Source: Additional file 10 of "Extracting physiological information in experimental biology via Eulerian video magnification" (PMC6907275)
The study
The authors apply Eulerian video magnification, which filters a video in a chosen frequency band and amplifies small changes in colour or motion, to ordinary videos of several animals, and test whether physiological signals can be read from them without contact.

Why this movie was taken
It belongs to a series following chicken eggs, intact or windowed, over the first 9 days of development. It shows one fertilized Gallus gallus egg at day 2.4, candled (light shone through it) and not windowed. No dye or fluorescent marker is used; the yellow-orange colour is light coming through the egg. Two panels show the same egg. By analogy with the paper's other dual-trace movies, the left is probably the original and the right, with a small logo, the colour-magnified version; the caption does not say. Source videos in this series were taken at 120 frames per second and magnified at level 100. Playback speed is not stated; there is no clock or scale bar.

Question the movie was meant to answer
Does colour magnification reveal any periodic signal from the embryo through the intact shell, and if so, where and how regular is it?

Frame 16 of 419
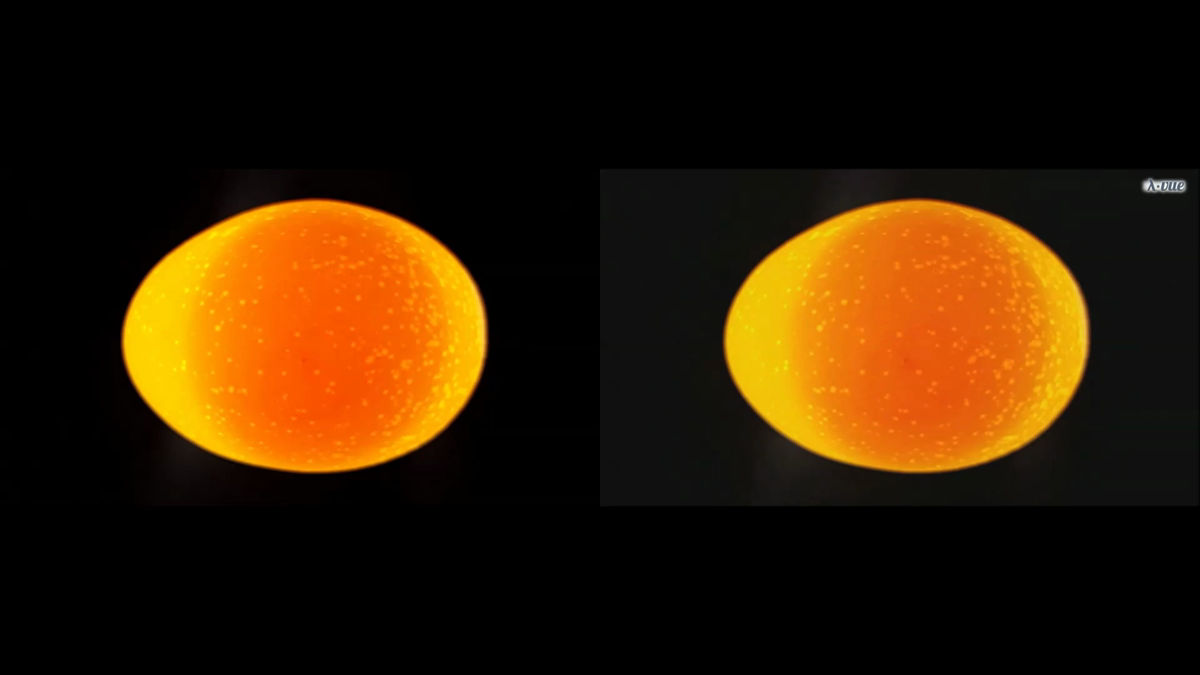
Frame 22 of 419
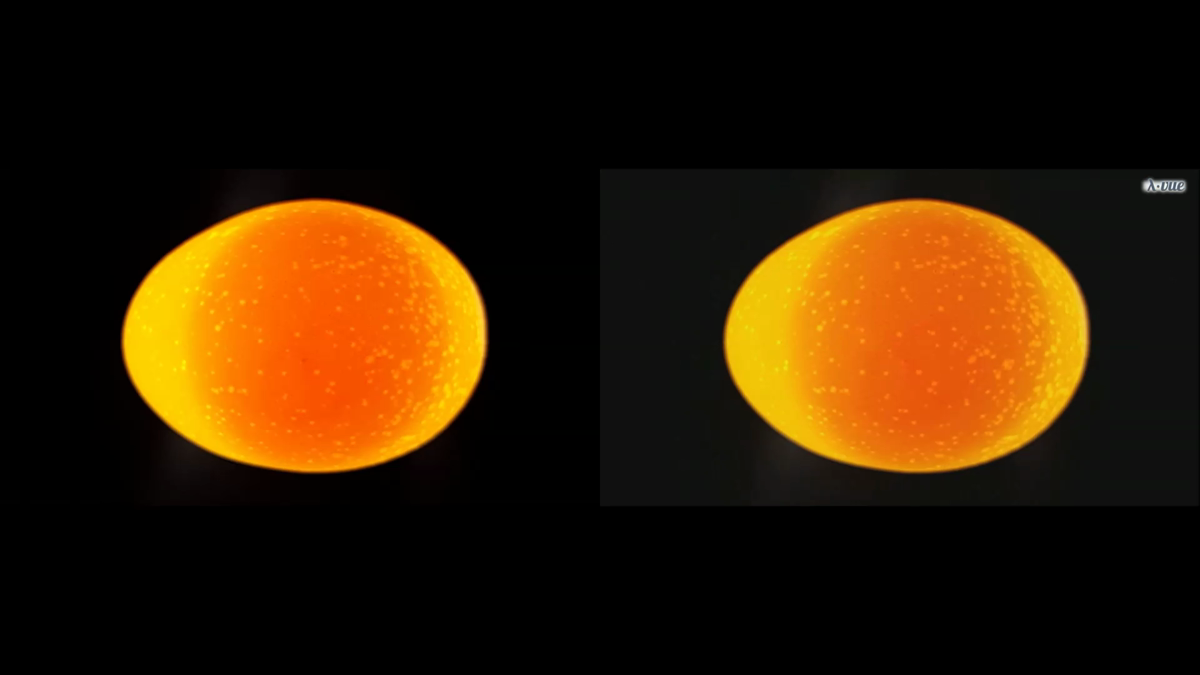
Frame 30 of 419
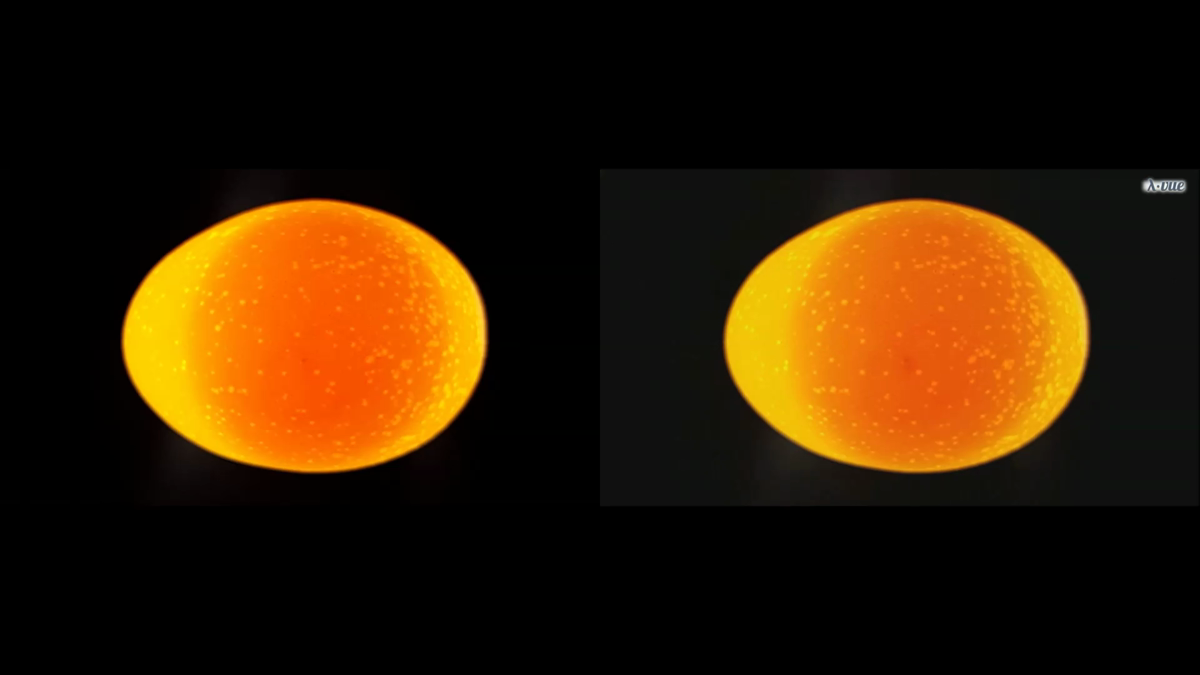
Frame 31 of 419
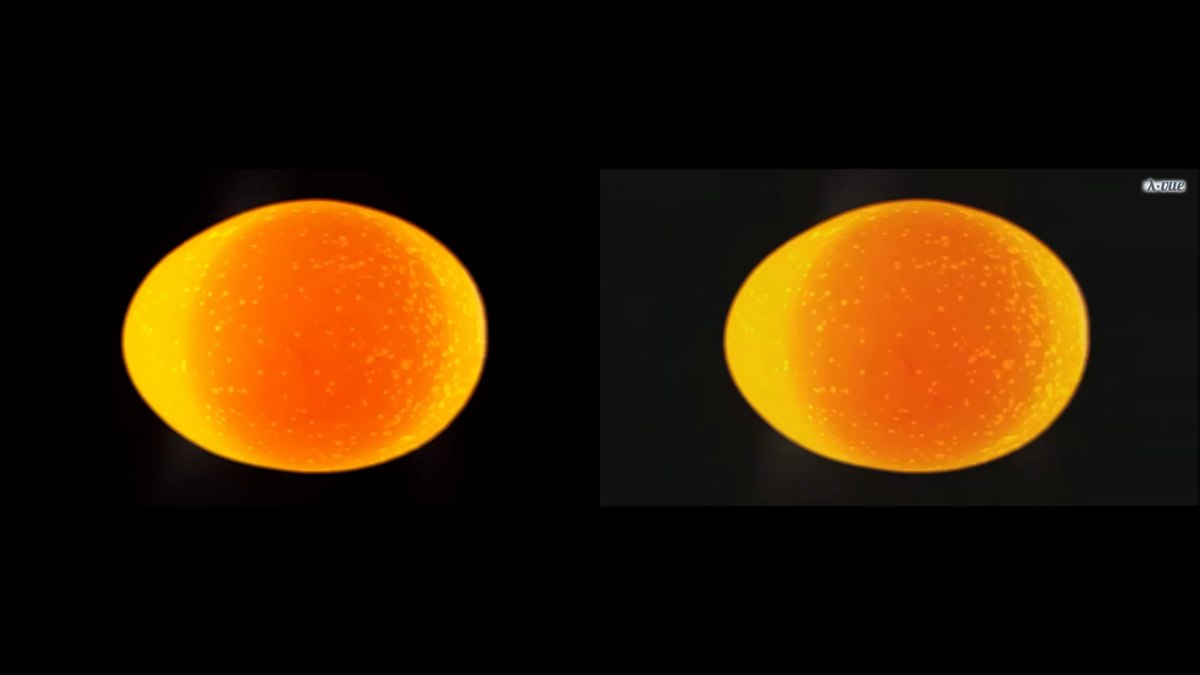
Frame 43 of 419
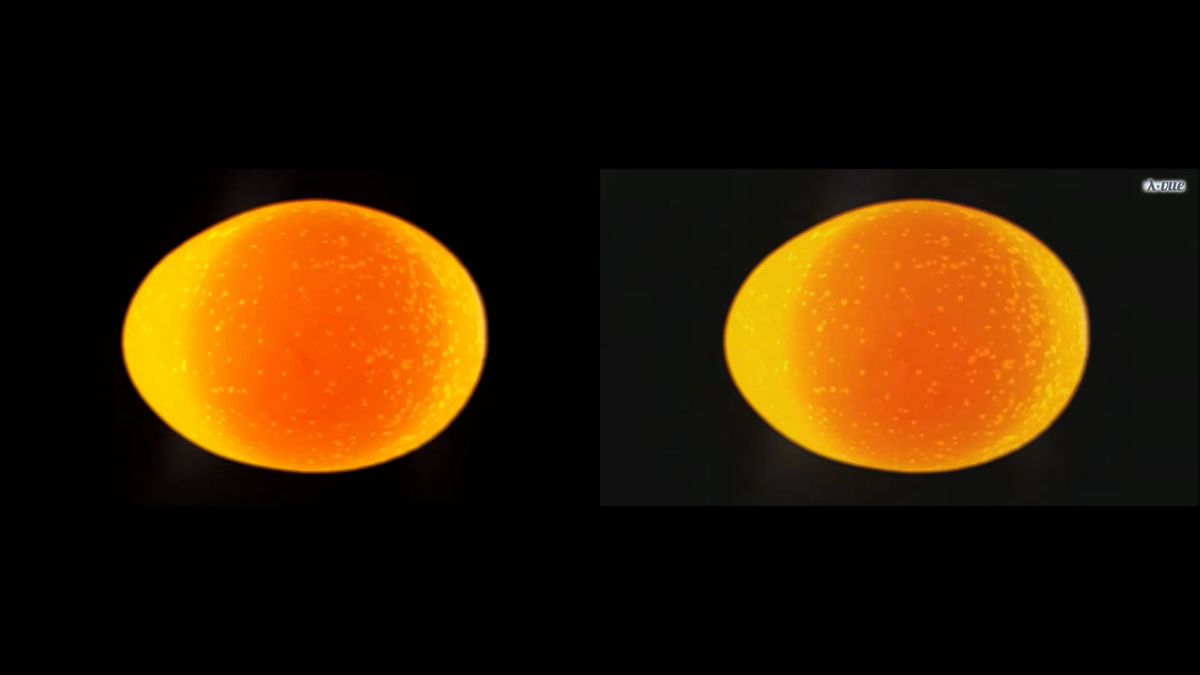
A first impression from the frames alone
One local pulse through intact shell, phase-coherent to the end. Seen: one small site darkens and pales repeatedly while shell specks hold still. The sheet samples it mostly every 12 frames and shows one slow apparent beat: dark 108-168, shrinking 180-227, pale 251-335, near yolk tint 347-371, dark again 383-419. Matching dark phases near 144 and 419 are 24 beats apart, about 11.5 frames each, which agrees with the frame-by-frame count. This ordered walk leaves no room for a missed or extra beat. Known: a day-2 chick heart beats at a few per second. Inference: a steady heart at about 2.6 per second if playback is 30 frames per second. The narrow filter still hides beat-to-beat variation.

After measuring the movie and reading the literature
Chick heartbeat seen through shell: already published
One small spot in one intact 2.4-day hen's egg darkens and pales about 2.6 times a second to the end of the movie; this is very probably the embryo's heartbeat, the paper already plots it, and the narrow video filter could hide a single missed beat.

At day 2.4 the chick heart is a looped tube that has been beating for about a day. The first reader saw one spot in the magnified panel darken and pale steadily and judged the rhythm coherent, near 2.6 beats per second.

What could not be tested comes first. No infertile egg, shifted filter or unmagnified 120-frame source is available. In the compressed raw panel the signal is only suggestive: in phase with the magnified beat, red at the heart exceeds 134 of 134 control boxes, but its amplitude alone is beaten by 4, and green and blue are weaker evidence.

The observation holds in this one egg. Variance is concentrated at one spot, where green swings with an amplitude of about 17 levels. Troughs come every 11.54 frames, 2.60 Hz at an assumed 30 frames per second. The paper's spectrum of the same video is labelled 2.55 Hz.

Could the filter make such steadiness? Noise elsewhere in the egg shows a narrow effective band, about 2.43 to 2.65 Hz. Phase scatter at the heart is 0.029 rad; all 134 of 134 controls are worse, minimum 0.094. In 6000 simulated noise runs none was as steady. So the phase order is not filtered noise. The heart's rate, however, is not clearly off the filter centre, and 14 of 134 controls phase-lock to it above 0.8, so weak spread of the signal or shared noise exists.

One part of the interpretation goes too far. The reader said the walk leaves no room for a missed or extra beat. In simulation, removing or adding one beat leaves the peak count unchanged and phase scatter only about 0.04 rad; a half-beat reset would be obvious. Sustained random variation above about 1% is unlikely. These limits assume a filter shape. In the axolotl movie, too, the narrower filter gave a steadier-looking gill beat at the same rate.

A weak half-rate line is probably encoding: troughs do not alternate, although a simulated codec does not match every line. A lag across the spot and a nearly opposite green patch repeat in four time quarters, but red disagrees and maps farther out do not reproduce, so this stays untested.

The finding is already in the paper. Fig. 8a-f shows this spot, its variance map, trace and spectrum, and the text tests ten intact eggs. The nearest independent work measured intact eggs by smartphone from day 4, with an infertile egg showing no peak. What remains is a technical caution about counting beats after a narrow filter.

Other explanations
1. Filter ringing on noise (about 1%). For: slow ramp, narrow band, heart rate not clearly off the filter centre. Against: 0 of 134 controls and 0 of 6000 simulated noise runs are as steady.
2. Lamp flicker or camera gain (about 1%). For: 14 of 134 controls phase-lock above 0.8. Against: it should be global; amplitude is 12-32 times larger at one spot.
3. Shell or camera movement (under 1%). Against: no comparable signal at the specks; the rim has weak modulation whose phase changes between thirds.
4. True beat alternation (about 2%), suggested by lines at 1.30 and 3.90 Hz, alternating intervals (lag-1 correlation -0.46) and a better fit by half-rate than by alias lines. Against: troughs do not alternate (70.49 vs 70.41); a codec-like hold of a pure sine yields lines of similar size, though it does not match the 5.2 Hz line.
5. Isolated missed, extra or early beats hidden by the filter (about 10%): not excluded.

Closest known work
Nearest: PMC6907275 (source, opened): same egg, spot, trace and spectrum. Left as new: only the phase comparison with filtered noise and the demonstration that a filtered count cannot exclude a missed beat.
PMC6891743 (opened): smartphone video photoplethysmography through intact hen eggs, from day 4; an infertile egg shows no peak in 2-5 Hz. Same principle, supplies the missing kind of control; later age, whole-image signal, 0.5-10 Hz filter.
PMC7472362 (opened): LED photoplethysmography of incubated chick eggs with infertile controls; not imaging.
PMC10052854 (abstract only): Eulerian magnification of thermal wildlife video.
PMC13308874 (abstract only): laser speckle imaging of vessels in intact eggs, days 3-4.

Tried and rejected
Raw-panel spectrum at the heart: no peak above noise; lock-in only suggestive. Rate off the filter centre as proof against ringing: dropped, within 1 SD of controls. Beat alternation: likely encoding. Fixed vessel map outside the heart: not reproducible. Axolotl: gill phase SD falls from 0.067 (wide) to 0.041 (narrow) over unequal clips, so narrowing may itself make a beat look steadier; its background peak also sits at the gill rate in both parts. Mouse: no clean comparison. Drift 2.591 to 2.613 Hz: ramp and end effects possible, not claimed.

